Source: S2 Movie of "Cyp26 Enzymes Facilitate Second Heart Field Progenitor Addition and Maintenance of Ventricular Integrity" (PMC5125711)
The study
The authors reduce Cyp26a1 and Cyp26c1, enzymes that promote the breakdown of retinoic acid, in zebrafish embryos and study how the heart develops after the initial heart tube has formed.

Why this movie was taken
It follows the heart muscle cells of a living Cyp26-deficient embryo (cyp26a1 and cyp26c1 morpholinos) from about 40 to 52 hours post fertilization; a control embryo is in S1 Movie. The line is Tg(myl7:EGFP), in which EGFP marks differentiated cardiomyocytes; other tissues are not labelled. Single panel: a 3D reconstruction of confocal z-stacks, mounted for a frontal view of the heart. Colour codes depth only, from blue (0 µm) to pink (120 µm), not different markers or signal levels. The printed clock runs from 0:00 to 12:59, apparently hours:minutes; stacks were taken every 15 or 30 min (about 15 min fits the frame count). The drawn box is about 312 × 299 × 120 µm (small print). No chambers are labelled in the frames.

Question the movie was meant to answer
How do the shape of the heart and the positions of its labelled cells change, if at all, over this period in a Cyp26-deficient embryo?

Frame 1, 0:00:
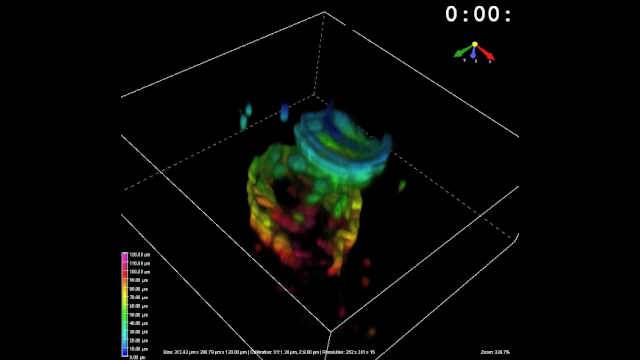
The zebrafish heart at about 40 hpf is a looping two-chambered tube: a single layer of cardiomyocytes around endocardium, with extracellular matrix between them. Normally the muscle cells stay joined by cell-cell junctions while the chambers balloon and late-differentiating second heart field cells extend the arterial pole. Cyp26 enzymes promote the breakdown of retinoic acid, so their depletion should leave cardiac and neighbouring cells exposed to excess signal. The movie tests whether a myocardium that has already formed can still hold its shape and keep its cells in place.

At the start, this heart has two connected myocardial regions. A shallow, curved cup joins a deeper sac, whose wall is built of individually distinguishable, rounded or elongated cardiomyocytes. The sac is probably the ventricle and the cup the atrium, though this view alone cannot settle it. The sac's wall is uneven, with dark gaps on its near face and at its deep end; these could be real breaks, thinly labelled cells or signal lost with depth. Several EGFP-positive bodies already lie apart from both regions, most near the deep end. They may be cardiomyocytes outside the wall, but one time point cannot show whether they left it, never joined it, or are fluorescent debris.

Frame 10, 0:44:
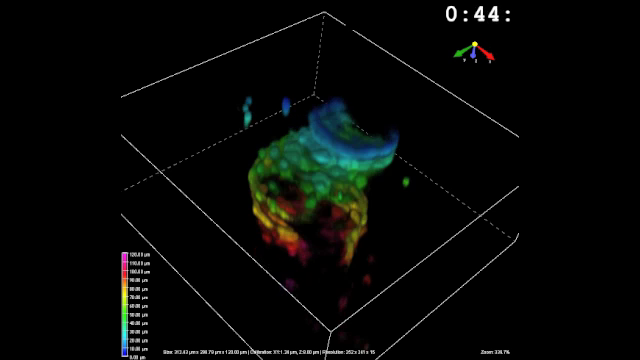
The two chambers stay joined while the cardiomyocytes on the sac's near face, beside the cup, become more prominent. Over 44 minutes, rounded, bulging cells come to fill much of this region, and the dark gap shrinks and is partly covered. The gap is therefore unlikely to be a fixed hole in the muscle. Cells may be shifting within the wall or rounding up as their contacts loosen, but the chamber could also have tilted, or been caught at a different phase of the beat. In normal ventricles at this age, outer-curvature cardiomyocytes spread and elongate, while inner-curvature cells grow taller and stay rounder (PMC13106787). Rounding would therefore be notable on the outer curvature but expected on the inner one, and this view does not settle which face is seen.

The cup and the detached bodies beside it also rise slightly, so some of this is movement of the whole heart. The cup's rim now lies near the top of the imaged volume, so its open shape may partly reflect a cut-off chamber. The detached bodies largely keep their places, the deepest growing fainter, and no cell can be followed leaving the wall.

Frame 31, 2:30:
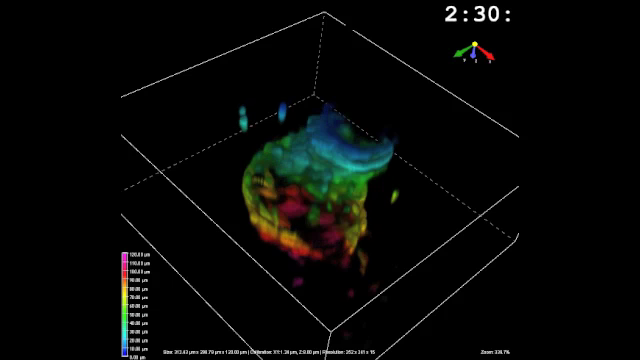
The sac keeps its overall rounded form and its connection to the cup, but its near face no longer reads as a continuous cardiomyocyte layer. The gap there varies early on, then from about 1:29 stays wide enough to reveal cells of the far wall, so the covering seen at 0:44 did not last. A few rounded cells remain at its edge or across it. Weakening cell-cell adhesion could open the wall this way, but so could stretching or tilting of the chamber. Comb-like stripes in the wall suggest beating during scanning, which also makes the outline of the gap uncertain.

At the free tip of the deep end, a cardiomyocyte or part of one seems to be drawn out of the wall. A short EGFP-positive tail hangs from the tip from 0:59 to 1:29. A separate bead lies beyond it at 1:44, a beaded thread joins the two from 1:59 to 2:14, and by 2:30 an elongated body lies beside the tip with no clear connection. This is so far the closest view of a cell leaving the wall, although the thread may only have become too thin to see. The cup, and the single body beside it, also sit slightly deeper, so some displacement is shared movement.

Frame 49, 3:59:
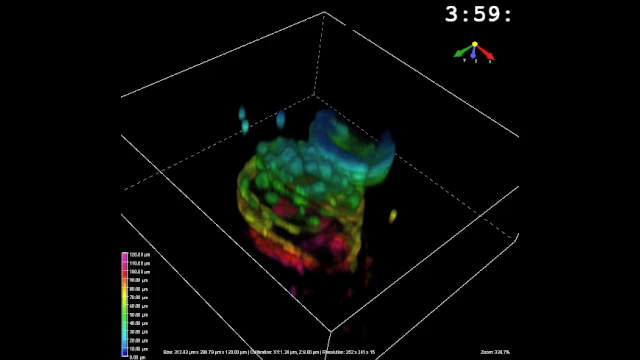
The sac's near face is better covered than at 2:30, but by a loose mesh of individual cardiomyocytes rather than a sheet. Rounded cells and a thin strand of myocardium now lie across the gap, with dark slits between them and far-wall cells still visible behind. The cells beside the cup stand out as rounded bulges. This relief fades around 2:59 to 3:15 and returns in the last three stacks, so beat phase or scan blur accounts for some of it. Loosened contacts would explain both rounding and slits, but junctions are unlabelled, and thinly labelled wall could look similar.

The elongated body at the sac's tip stays apart until 3:29, then by 3:44 to 3:59 lies back against the wall, so it was probably still tethered or simply swung aside. The single body beside the cup, by contrast, has sunk from about 52 µm deep at 1:44 to about 68 µm and moved toward the sac. The cup and the bodies near the sac's shallow edge hardly change depth, so it moves on its own, as a loose cell would. No cell can yet be followed completely out of the wall.

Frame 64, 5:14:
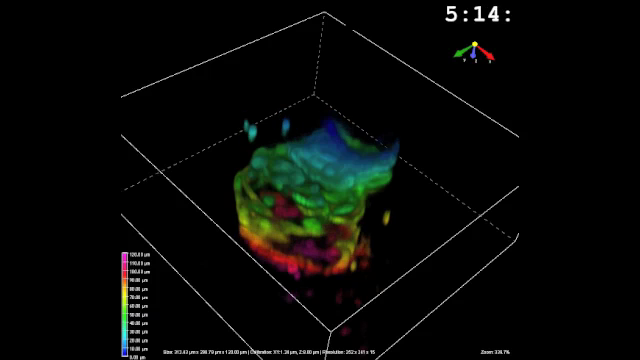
The sac's deep end, open between its two sides until about 4:14, gains a continuous rim of cardiomyocytes by 5:14. A band at about 90 to 100 µm depth now joins the two sides, leaving a window above it through which far-wall cells show. The deep muscle may be filling in, perhaps as late-differentiating cells switch on EGFP, or the heart may have turned so that more of it is seen. The near face is still a loose mesh. A band of myocardium with a rounded cell, recurring from about 4:14, crosses it between two openings, by rearrangement or beat phase. Beside the cup, crowded bulges give way to fewer, smoother contours, and the cup's near wall alternately spreads over the sac and draws back, probably beat phase plus tilt.

At the deep tip, the body that had swung back against the wall is small and dim by 4:14 to 4:29. From 4:45 a compact, brighter body stands clear of the tip, and it is still separate at 5:14. It is probably the same one, and a good candidate for a cardiomyocyte detaching, perhaps through weakened adhesion, but a thin unseen connection remains possible. EGFP-positive fragments beside it also become clearer from about 4:29.

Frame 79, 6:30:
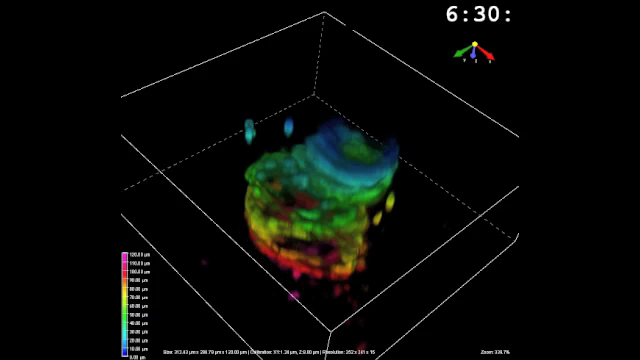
The clearest change is outside the wall. A second elongated EGFP-positive body appears between 5:30 and 5:45, close beneath the cup's outer side, then joins the one that has lain there since 0:00. Its brightness and cell-like size make it a strong candidate for a cardiomyocyte that has left the myocardium, perhaps pushed out after losing its junctions. It is already separate when first seen, so it could also have drifted in from behind the heart. It sinks from about 52 to 68 µm in 45 minutes while the cup holds its level, so it is probably not firmly attached. The older body, itself now at about 74 µm, has drifted close to the sac's side.

The sac's strands change reversibly: the gap widens at 5:30, and the crossing band with its rounded cell returns by 5:59, so beat phase probably explains much of this reshuffling. At 6:30 the sac is narrower and its openings smaller, possibly from contraction or tilt rather than repair. The rim around the deep end stays closed, with the window above it. The body at the wall's tip, distinct until 5:45, is no longer clearly separate, so it may have rejoined the wall or been hidden by it.

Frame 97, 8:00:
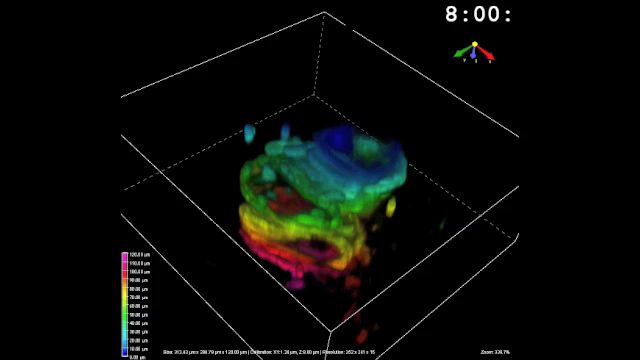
The sac's near wall is still holding together only as bands and beads of cardiomyocytes, and it keeps switching between a covered and an open state. Rounded cells span most of it at 6:45 and much of it at 7:14, but by 8:00 a wide opening exposes the far wall, bordered by a smoother, thicker rim. Because neighbouring stacks swing both ways, filling and contraction probably stretch and relax a weakly joined layer; steady cell loss is not shown. The window at the deep end, in contrast, stays open throughout as a rimmed oval. At 8:00 the sac reaches deeper while the cup lies shallower, which fits a stretched or tilted heart.

Of the two elongated bodies beneath the cup, the smaller, present since 0:00, disappears between 7:14 and 7:30 after drifting close to the sac's side; it was carried off, broken down or hidden behind the wall. The larger newcomer persists, still detached. EGFP-positive fragments beyond the deep end brighten and form a trail by 8:00, perhaps debris from lost cardiomyocytes. From 7:14 a stalk of myocardium approaches or joins the deepest body beneath the sac, so that one may not be detached.

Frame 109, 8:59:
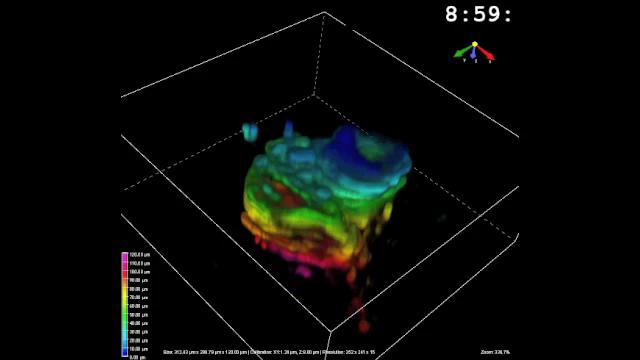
The sac's near wall goes from open back to mostly covered, through a series of partial states. Rounded cardiomyocytes encroach on the opening by 8:14, a slender, beaded band divides it at 8:29, and by 8:59 only a smaller window onto the far wall remains. The same swings came earlier, so this is more likely a loosely knit wall sampled at different beat phases than repair. The bulging cells beside the cup, however, are numerous and distinct again, so the smoothing at 5:14 did not last. Persistent rounding fits weakened cell-cell contacts, though junctions are not labelled.

The deepest body beneath the sac has no visible stalk at 8:59, so the attachment suggested at 8:00 is intermittent or only apparent. Beneath the cup, the elongated body persists, now with several small EGFP-positive fragments between it and the deep end. These could be shed cardiomyocytes or their debris, but none can be traced from the wall. The sac's deep end also lies slightly shallower, probably through tilt or contraction.

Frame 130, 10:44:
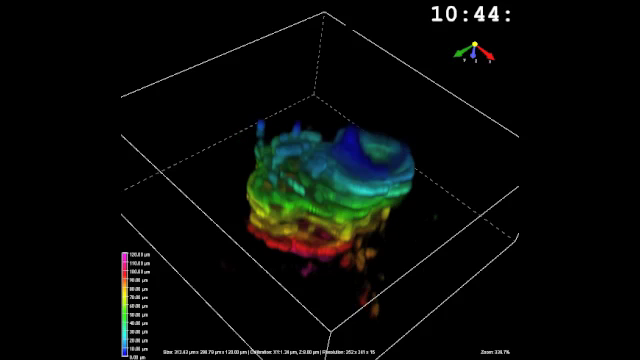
The sac's near wall is now mostly closed: dark or far-wall openings take up only about a tenth of the heart's outline, against about a third at the start. Stronger EGFP signal, a turned heart or real filling-in could each contribute. The covering is still made of separate pieces. The rim below the gap looks smooth at 9:14, when scan stripes blur it, then shows ridges from 9:29 to 10:44 like those at 8:44. Cells also bridge the deep-end window from 9:29. At 9:44 to 9:59, a strand lies inside the near-face opening, deeper than its rim but shallower than the far wall, as if part of the near wall hung inward. Weakened contacts under beating load would fit, though a contracted, folded wall could look similar.

Near the sac's shallow outer edge, the clustered loose bodies separate and re-form by 9:59, as cells adhering weakly to one another might. The lower ones are no longer distinct at 10:29, probably lost against the nearby wall. At 10:44 a beaded column links the remaining body visually to the sac, by contact or by overlap. The elongated body beneath the cup dims from 9:14 and merges with the cup's underside by about 9:44. Fragments beside the deep end are abundant through 10:44 and lie shallower.

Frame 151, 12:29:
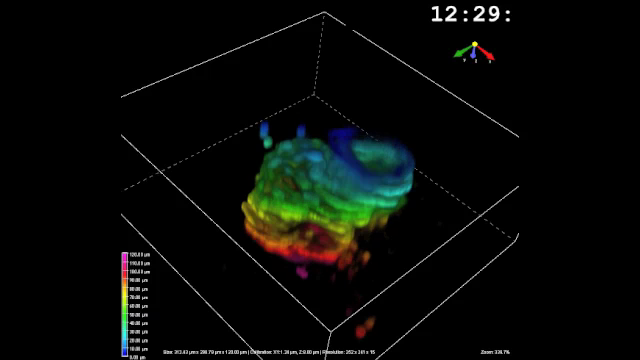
At the sac's deep end, the window in the cardiomyocyte wall reopens. Cells bridge much of it from 10:44 to 11:29, then it is wide at 11:45 and 12:00, smaller at 12:14 and open again at 12:29, with far-wall cells visible through it. The earlier rimmed window lay in the same region, so this is probably a recurring thin or weakly joined place, stretched by filling or tilt, rather than a new tear. The near-face gap also swings, probably with beat phase: wide at 11:15 and 12:00, mostly covered by 12:29, its edge cells still rounded rather than flattened.

A rounded body is distinct again at the sac's shallow edge from 10:59, probably one of those lost to view at 10:29. A strand seems to tie it to the wall at 11:15, but by 12:29 it is rounded and apparently free.

Beyond the deep end, an EGFP-positive body at the far end of the trail of fragments separates from it by about 10:59 and drifts farther from the heart; a rounder body lies beside it at 12:29. The fragments close to the wall thin out after about 11:29. This fits loose cells or debris, not attached muscle.

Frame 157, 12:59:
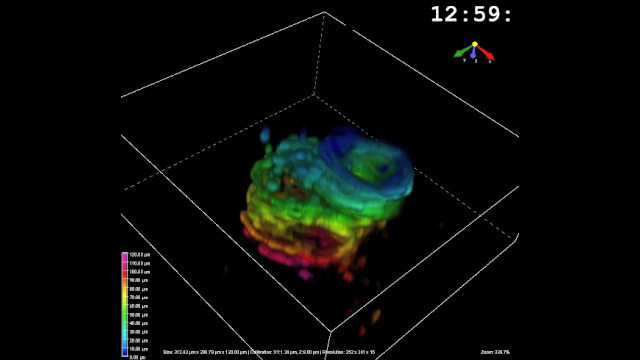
The deep-end window in the sac persists to the end. Over the last hour it varies with posture, but it has recurred in the same region since the deep rim closed by 5:14, so it is probably a lasting thin or open part of the wall. Weak cell contacts, sparse EGFP there or a natural opening of the chamber could each explain it. A finger of cardiomyocytes reaches into it at 12:45, and by 12:59 the rim beside it has separated into two roughly parallel bands. On the near face, slender strands span slits at 12:45, then beadlike cells surround an irregular gap: still rounded, still not a sheet. The sac reaches deeper as more of the cup's wall enters the volume, so the whole heart has partly sunk or tilted.

Far beyond the deep end, the two loose bodies shrink and move apart, as unattached cells or debris would, and fewer fragments lie beside the wall than around 10:00. Over the whole movie, the chambers stay joined and the sac's wall becomes more covered, though by rounded, separately visible cells. EGFP-positive bodies come and go outside it throughout. This suggests cardiomyocytes being lost, although none was followed completely out.

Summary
The embryonic heart pumps through a thin layer of cardiomyocytes, which must stay joined under beating load as the chambers grow. With Cyp26 depleted, excess retinoic acid probably disturbs that cohesion, although the movie measures neither. At 0:00 a sac, probably the ventricle, already had gaps, and EGFP-positive bodies already lay outside the heart. From 0:59 to 2:30 a piece of the sac's deep tip was drawn out on a thread; it swung back by 3:59, and a compact body stood clear there from 4:45. The deep end gained a continuous rim by 5:14, leaving a window that was partly bridged from 9:29 to 11:29 and open again from 11:45. A new elongated body appeared beneath the cup, probably the atrium, by 5:45, beside one present since 0:00. Rounded cells and strands covered the near face in a mesh that opened and closed between stacks, yet openings fell overall from about a third of the heart's outline to about a tenth by 10:00. Fragments beside the deep end increased until about 10:00 and then thinned.

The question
The movie answers this partly. The two chambers stay joined and the labelled outline grows by up to about a quarter by 8:00, partly because more of the cup enters the volume. The sac changes from an open, gapped pocket to a mostly closed wall of rounded, separately visible cells. Loose bodies move independently of it: one beneath the cup sinks about 16 µm between 5:45 and 6:30. This supports cardiomyocytes leaving the myocardium, but no cell was followed completely out. In the control movie the deep chamber is also a net of strands with the far wall visible, so gaps alone cannot be attributed to Cyp26 loss. Its cells look more elongated, and material outside the heart covers about a quarter of the area seen here, though view and brightness differ and each movie shows one embryo. Other work reports that embryos depleted of the same two enzymes extrude cardiomyocytes from the ventricle by 48 hpf (PMC6329608). Beating, tilt and coarse depth sampling (8 µm steps in the small print) limit the reading.

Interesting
First, the cup's wall stays comparatively smooth while the sac's cells stay rounded and separate (3:59, 12:59). Ventricular cardiomyocytes may be more sensitive to retinoic acid, or bear more load; but the control's shallow chamber is also the smoother one, so part of this is normal. I am moderately sure of the difference, less of its cause. Chamber-specific markers, junction staining and a retinoic acid reporter would test it.

Second, the sac's gaps open and cover reversibly between stacks. Weakly joined cells may be pulled apart by each beat, but scan timing could mimic this, and the control also shows scan-timing zigzags; my confidence is low. In klf2 mutants, contraction is needed for cardiomyocytes to be extruded (PMC6329608). Beat-gated light-sheet imaging with membrane and cadherin reporters, with and without stopping contraction, would test whether that holds here.

Third, bodies beside the sac's shallow edge remain EGFP-positive from 0:00 to 12:59, cluster and separate, and by 10:44 one appears linked to the wall. They could be surviving extruded cardiomyocytes or cells that never joined. Their persistence is fairly clear, their origin unknown. Photoconverting single wall cells earlier, with a cell-death marker, would show where they come from and whether they are alive.

